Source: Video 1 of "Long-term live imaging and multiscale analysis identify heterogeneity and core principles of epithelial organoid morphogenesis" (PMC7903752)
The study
The authors film many organoids in parallel for up to 7 days in thin FEP-foil cuvettes containing extracellular matrix, and quantify behaviour from single cells to whole cultures.

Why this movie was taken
It is part of the basic description of the cultures, seeded as cell clusters. Left panel: mouse pancreas-derived organoids (mPOs) expressing the nuclear marker Rosa26-nTnG (grey). Right panel: human cholangiocarcinoma-derived organoids (hCCAOs) expressing H2B-eGFP (nuclei, shown red) and LifeAct-mCherry (F-actin, shown green). Zeiss Lightsheet Z.1, 20x/1.0 detection, one stack every 30 min. Each panel has its own clock, in hours: left 0.0 to 141.0, right 0.0 to 45.0 in the frames supplied (the caption states 143 h and 10 h). Both scale bars read 50 µm but differ greatly in length, so compare sizes between panels with caution. Technical note: temporary signal loss comes from evaporation of medium in the imaging chamber outside the cuvette, refilled by hand; it is not biological. Late in the mPO recording, the culture medium was not exchanged further.

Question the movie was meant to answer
How do the shape, size and labelled signals of organoids in each culture change over time after seeding?

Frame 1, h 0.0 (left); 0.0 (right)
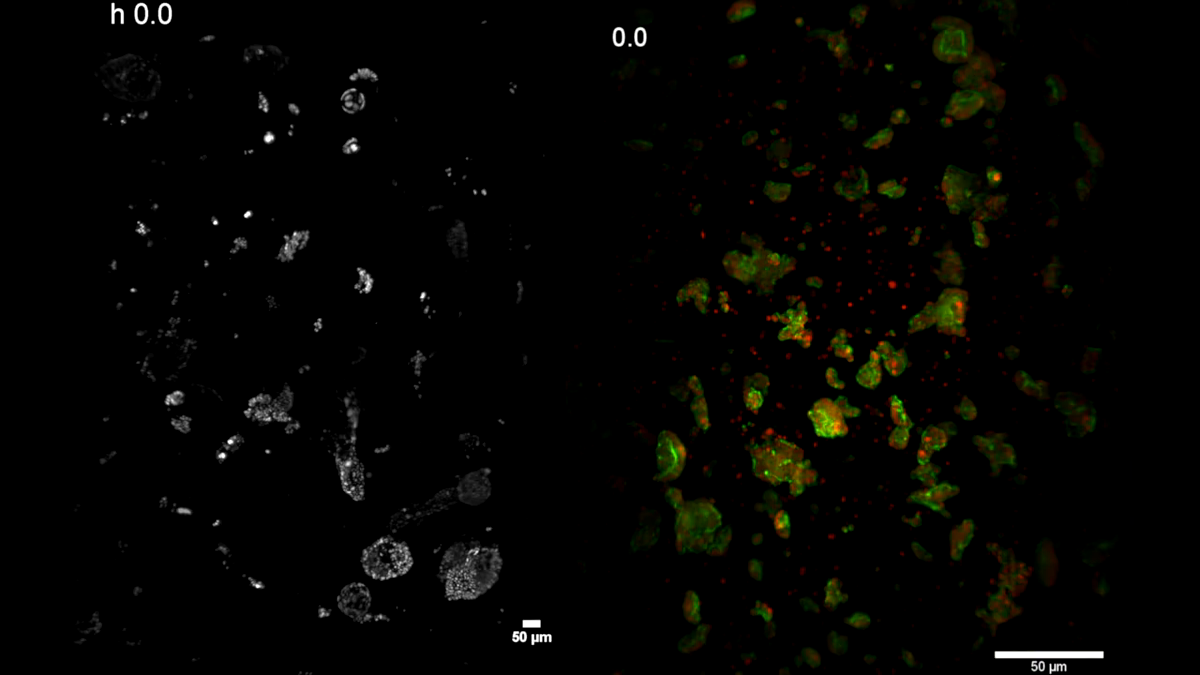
Both cultures are epithelia broken into clusters and embedded in extracellular matrix, now beginning to rebuild. In mouse pancreas organoids, duct-like cells are known to polarise against the matrix, seal into a monolayer around a lumen, and expand by dividing while ion transport draws fluid inward. The cholangiocarcinoma cells are tumour-derived bile-duct epithelium, in which polarity and lumen formation are often less orderly. The nuclear reporter tracks cell number and arrangement in the mPOs. In the hCCAOs, H2B marks chromatin and LifeAct shows F-actin, which concentrates at cell cortices and apical surfaces. The movie will test how each culture changes in shape, size and signal after seeding.

At time zero the mPOs are very mixed. Many are small, irregular clumps of nuclei, some are elongated or folded sheets, and a few near the bottom of the culture already form rounded shells with nuclei around a darker interior, so these probably kept or resealed a lumen. Small, very bright nuclear spots may be condensed, dying cells. The hCCAOs are mostly compact, angular fragments with cortical actin; strong actin lines inside a few could be apical surfaces facing a lumen. Scattered H2B spots between them, without clear actin, are probably loose nuclei or damaged single cells left from dissociation.

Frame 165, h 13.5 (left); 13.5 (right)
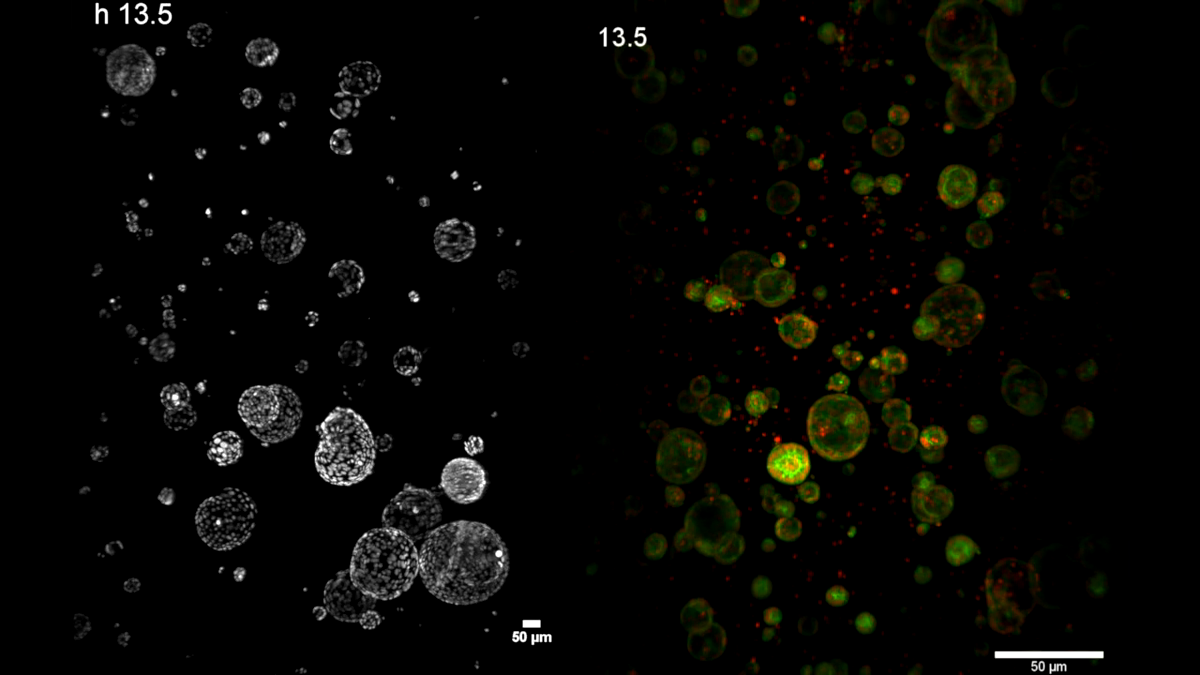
Both cultures have turned fragments into closed, hollow epithelia, in two phases. Sealing came first: within about two hours most angular hCCAO pieces and ragged mPO clumps compacted and rounded, probably as cortical actomyosin tension and cell-cell adhesion drew free edges together. The area covered by LifeAct falls slightly over the first 3 h while outlines become rounder. Larger or longer mPO fragments took more time; a strand of nuclei became a spindle, then a sphere by about 6.5 h, while the elongated body beside it is only now a broad ovoid.

Inflation followed. LifeAct-covered area grows by about two fifths between 3 and 13.5 h, as the first large hCCAOs gain a thin rim around a dim interior, and mPO nuclei now lie spaced apart over smooth shells. Nuclei spreading this far apart in under 14 h suggests that fluid secretion into the lumen stretches the wall faster than division adds cells. Touching spheres still have separate outlines, so fusion is not shown.

Contrary to my earlier caution, many of the larger hCCAOs form simple cysts, though many small bodies and one larger, bright one stay compact and actin-rich. The loose H2B spots largely remain scattered, supporting debris or damaged cells.

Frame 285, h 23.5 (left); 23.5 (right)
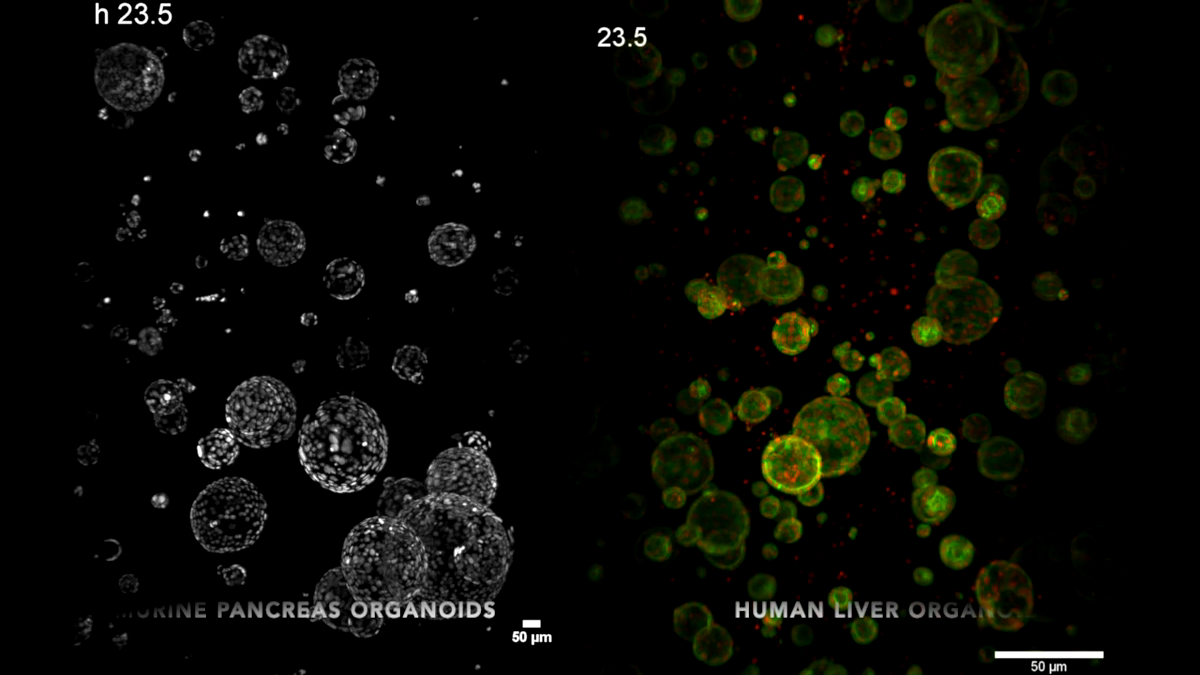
The larger cysts in both cultures keep inflating, but in the mouse culture expansion is already interrupted by sudden leaks. The upper-right mPO swells smoothly, then narrows by about an eighth in one 30-min step at 18.0 h and again at 23.0 h, refilling over hours in between. Losing a third of a sphere's volume that fast fits a breach in the wall that reseals, not cell loss, because its nuclei stay in a closed shell.

The indented mPO ovoid lost its notch by about 17 h and became a sphere, as expected if luminal pressure unfolds a continuous wall. Its densely nucleated neighbour widened by roughly half while its nuclei moved apart, probably more through stretching than division.

Several mPO walls also rotate: their nuclei stream together across the face of the shell at roughly 25-40 µm per hour while the outline stays in place, so cells probably crawl collectively on the matrix, as reported in gut organoids (PMC6514079).

From about 20 h, bright nuclear clumps appear within the rounded mPO's outline, perhaps cells shed into the lumen. The compact hCCAO has enlarged, its dense LifeAct core giving way to a bright rim, so it was probably a late-opening cyst.

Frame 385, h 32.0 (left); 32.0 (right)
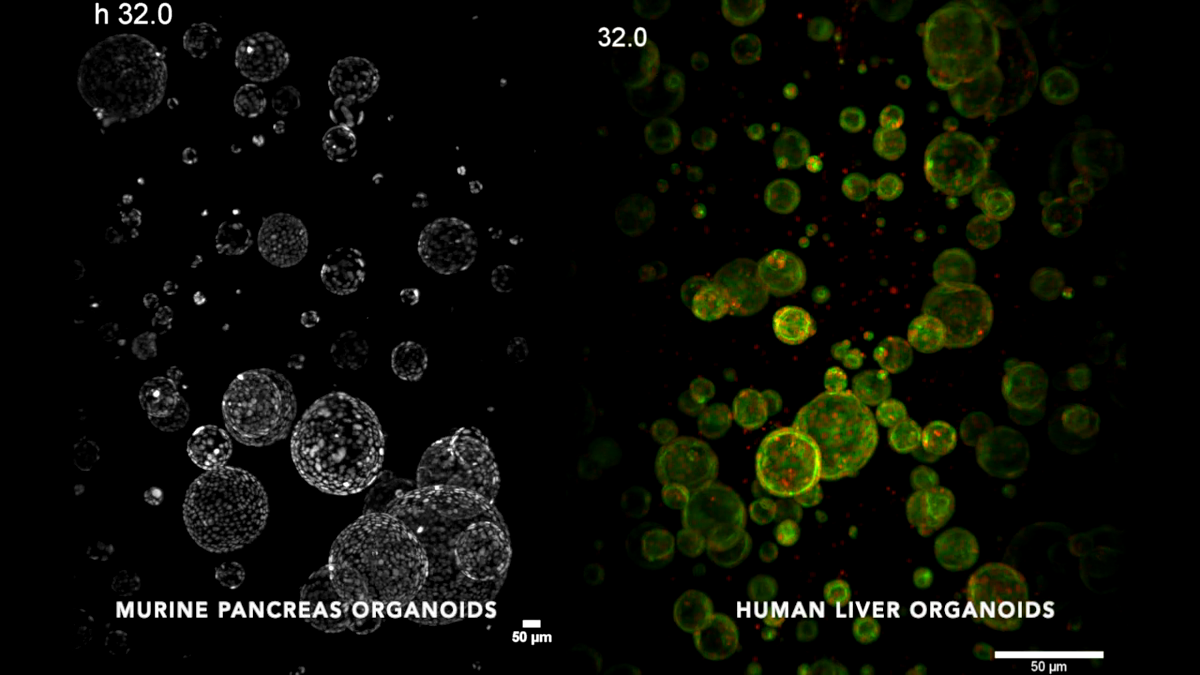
Two more mouse cysts lose fluid abruptly and refill, so inflation here is a repeated cycle of swelling and leaking. The central mPO narrows by about a tenth to a seventh at 24.0 h, within one 30-min step; its nuclei crowd together, then it regains its width by about 27 h. Its small net growth over this interval therefore hides a collapse and recovery. The small shell overlapping the largest mPO, already a hollow sphere by 16 h, contracts abruptly at 26.0 h into a bright, crowded body and reopens by about 32 h. As the two collapses fall at different times and large neighbours hold their size, the cause is probably local: rising pressure or a weak junction opens the wall, which reseals and is pumped full again.

Elsewhere the mPO at the upper left edge widens by about a quarter, and the lower-left one fills with closely packed nuclei that drift together across its surface, so this wall rotates while it grows.

The hCCAOs inflate more steadily: LifeAct-covered area rises by about a fifth, an angular cyst becomes round and wider, and the central pair's LifeAct rims persist where they overlap, so contact has not visibly led to fusion.

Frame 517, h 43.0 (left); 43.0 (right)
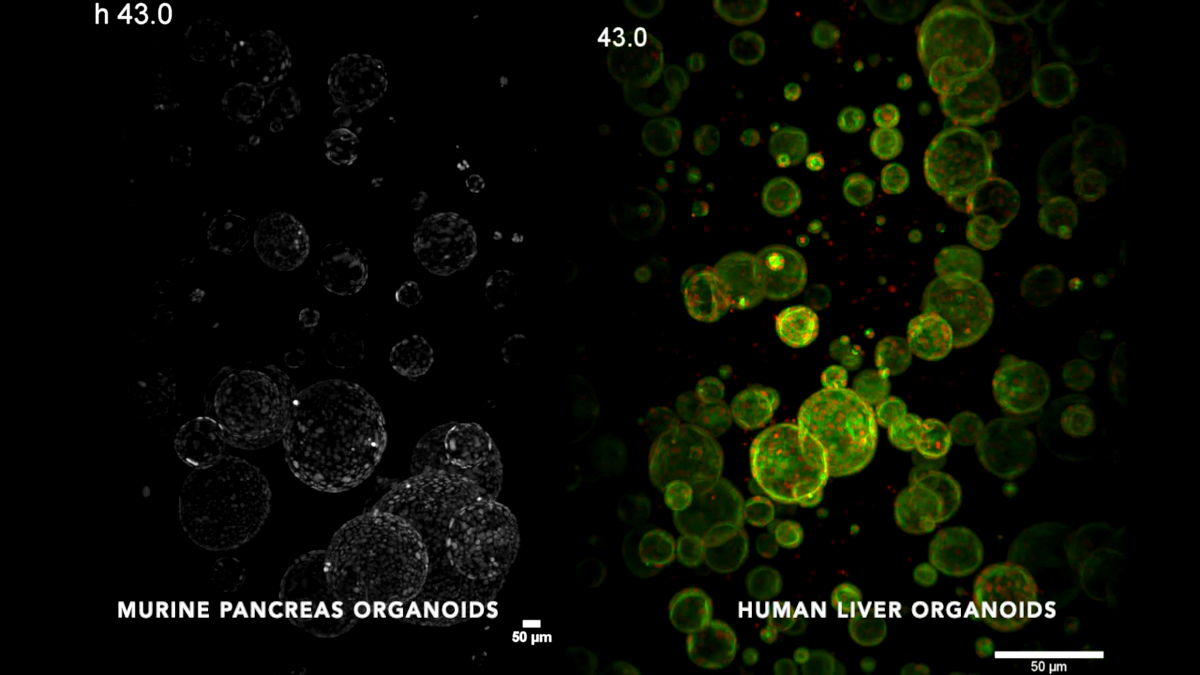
Cysts in both cultures keep inflating and press against their neighbours, with one more mouse collapse. The upper-right mPO narrows by about a seventh at 32.5 h in one 30-min step, its third such drop, and has refilled past its former width by about 40 h. The central mPO widens by about a tenth and meets the cyst beside it, but both nuclear shells remain separate. The small shell over the largest mPO keeps refilling and bulges past its outline, which supports an overlapping neighbour over an enclosed cyst. The irregular nuclear cap on the mPO above it, which was a hollow ring until about 20 h, becomes a round shell again, so this lumen has reopened. nTnG dims strongly after about 39 h, most of all at the culture's left edge; intact shells persist, so this fits medium evaporation, not cell loss.

Among the hCCAOs, the front cyst of the central pair widens by about a fifth, and the LifeAct rims still cross without fusing. In a nearby small cyst, LifeAct gaps and H2B nuclei shift at every step while its outline changes little, so its cells are rearranging or the wall is turning. A small hollow body at the edge of a neighbouring cyst has become a dense, actin- and H2B-rich ball, more likely a separate compacted organoid in projection than shed cells.

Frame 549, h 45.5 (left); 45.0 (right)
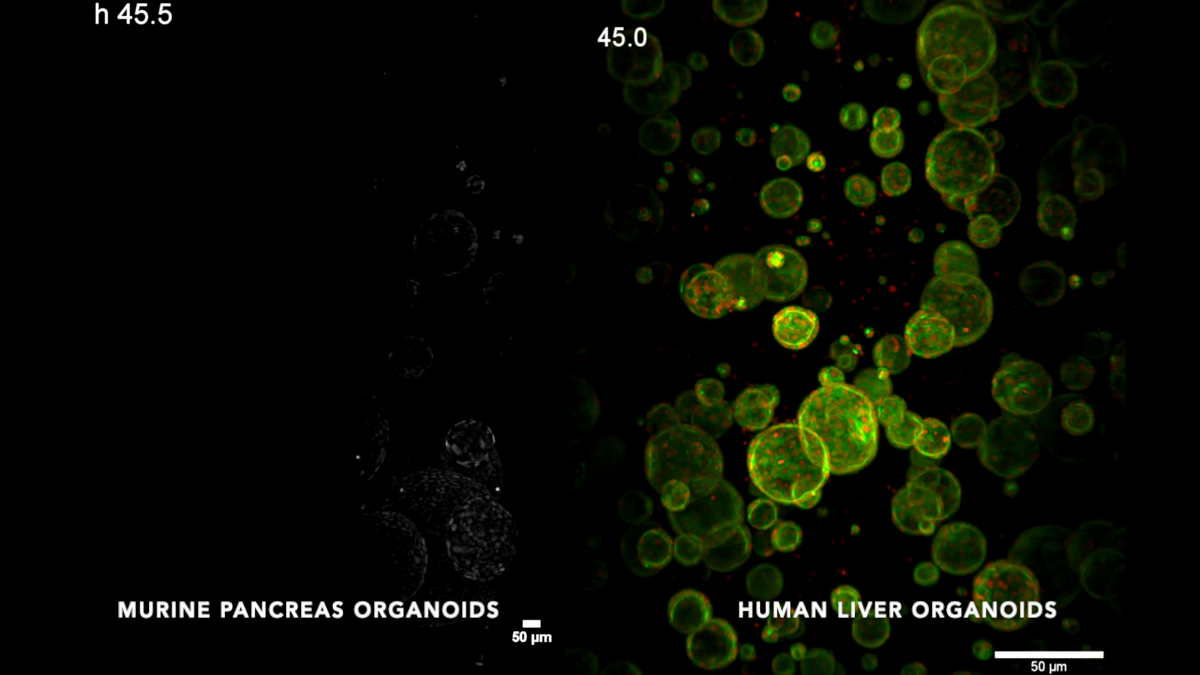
The mPOs show no evident change in shape while their nTnG signal vanishes progressively across the culture, cutting through the central cyst until only one side of its shell remains visible. Such a front, ignoring organoid boundaries, fits medium evaporation rather than cell death or reporter shutdown; nuclei still detected keep their shell arrangement. In the upper-right cyst, still visible for much of this time, nuclei keep streaming across the shell, so its cells are alive and motile while the signal falls.

The hCCAOs hold their size. In the small cyst with the shifting wall, a dark, actin-poor area and clusters of H2B nuclei change place between every frame, yet its height and left edge vary by only a few per cent. This fits cells rearranging within, or rotating with, a pressurised wall; it gives no support for a leak, because the outline does not contract as a deflating wall would. The dense actin- and H2B-rich body over the adjacent cyst persists, and the central pair hardly changes.

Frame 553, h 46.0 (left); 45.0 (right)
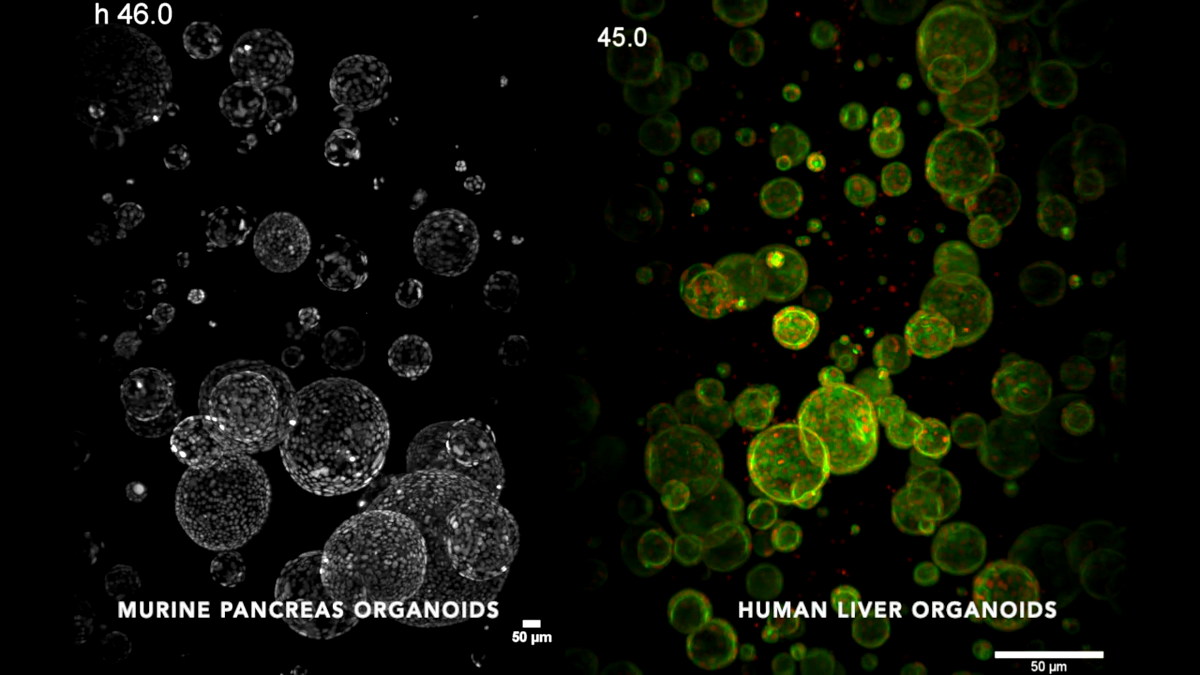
The mPOs were intact throughout the dark interval. nTnG returns across the whole culture within one 30-min step, and the central cyst shows its full round shell again, its right wall where the last visible nuclei had marked it. Cells could hardly rebuild so many nuclei, or refill them with reporter, that fast, so this strongly supports medium evaporation and refilling over death or reporter shutdown. Neighbouring walls still cross as separate nuclear shells, with no sign of collapse or fusion.

The restored signal also shows how differently the cysts balance growth and stretch. The large lower-left cyst carries many small, evenly packed nuclei, probably reflecting sustained division, whereas several small cysts have few, widely spaced nuclei, as if stretched by fluid with little proliferation. Bright clumps in the central cyst may be shed or dying cells.

The hCCAO clock remains at 45.0 with no change, so that panel adds no new evidence.

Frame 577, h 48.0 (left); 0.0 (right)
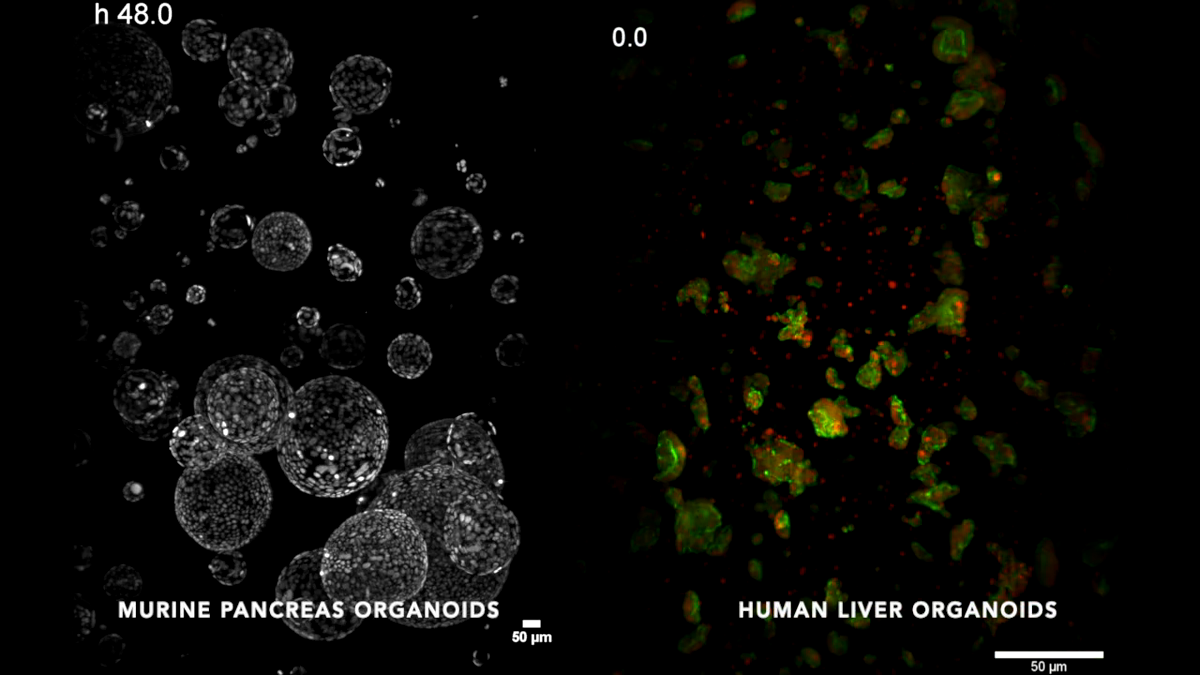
A small mouse cyst has abruptly deflated while the other large mPOs hold their shape. Lying just beside the densely nucleated sphere in the middle of the culture, it keeps an open nuclear shell until 47.0 h, then is a compact, uneven cluster by 47.5 h and stays so at 48.0 h. Its width falls by roughly a quarter to a third, and its nTnG-marked nuclei crowd together and look brighter. Such a one-step change favours a leak or rupture that let luminal fluid escape, with the stretched wall recoiling; cell death would not normally shrink a shell this fast, though death at the leak site is possible. Since its neighbours did not shrink alike, the cause is probably local to this cyst rather than a change in the medium. Refilling would show that its wall resealed.

The hCCAO panel has restarted at its 0.0 h fragments, so those cysts did not collapse.

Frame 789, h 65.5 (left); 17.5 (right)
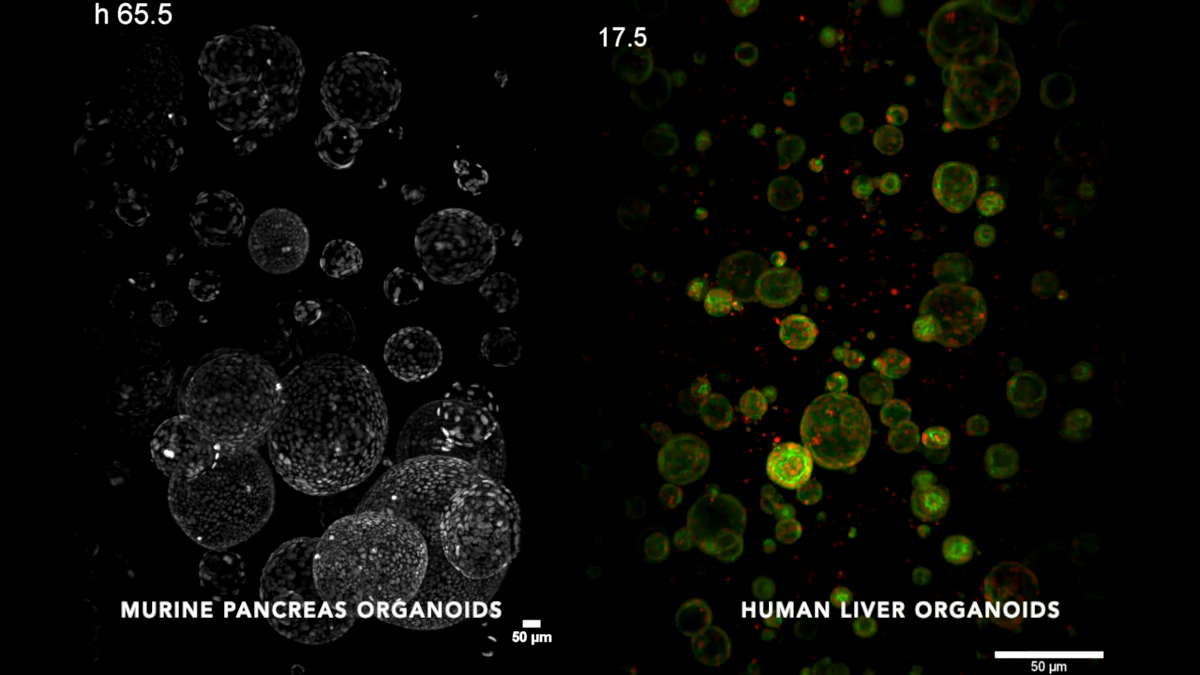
Mouse cysts keep cycling between leak and refill, while their walls stop rotating. The deflated small cyst beside the densely nucleated sphere is hollow again within a few hours and keeps widening until about 65 h, which supports a leak that resealed and refilled, although more slowly than in the central cyst earlier. The upper-right mPO widens by about a third by 64 h, then narrows by about a seventh at 65.0 h in one 30-min step, its nuclei crowding and brightening: another breach after long stretching.

Collective nuclear movement dies out cyst by cyst. Nuclei of the densely nucleated sphere already stay in place at 46 h, those of the lower-left sphere slow to a halt by about 51 h, and those of the central cyst stop by about 62 h. Crowding, confinement by neighbours or a deposited basement membrane could arrest them.

The small ovoid right of the central cyst widens by nearly a third, whereas the densely nucleated sphere hardly grows, so many cells do not ensure expansion. At the top, three overlapping mPOs enlarge into one lobed outline, which could be overlap or fusion. nTnG fades again along the left edge, as in the earlier evaporation episode.

The hCCAO panel replays its first 17.5 h.

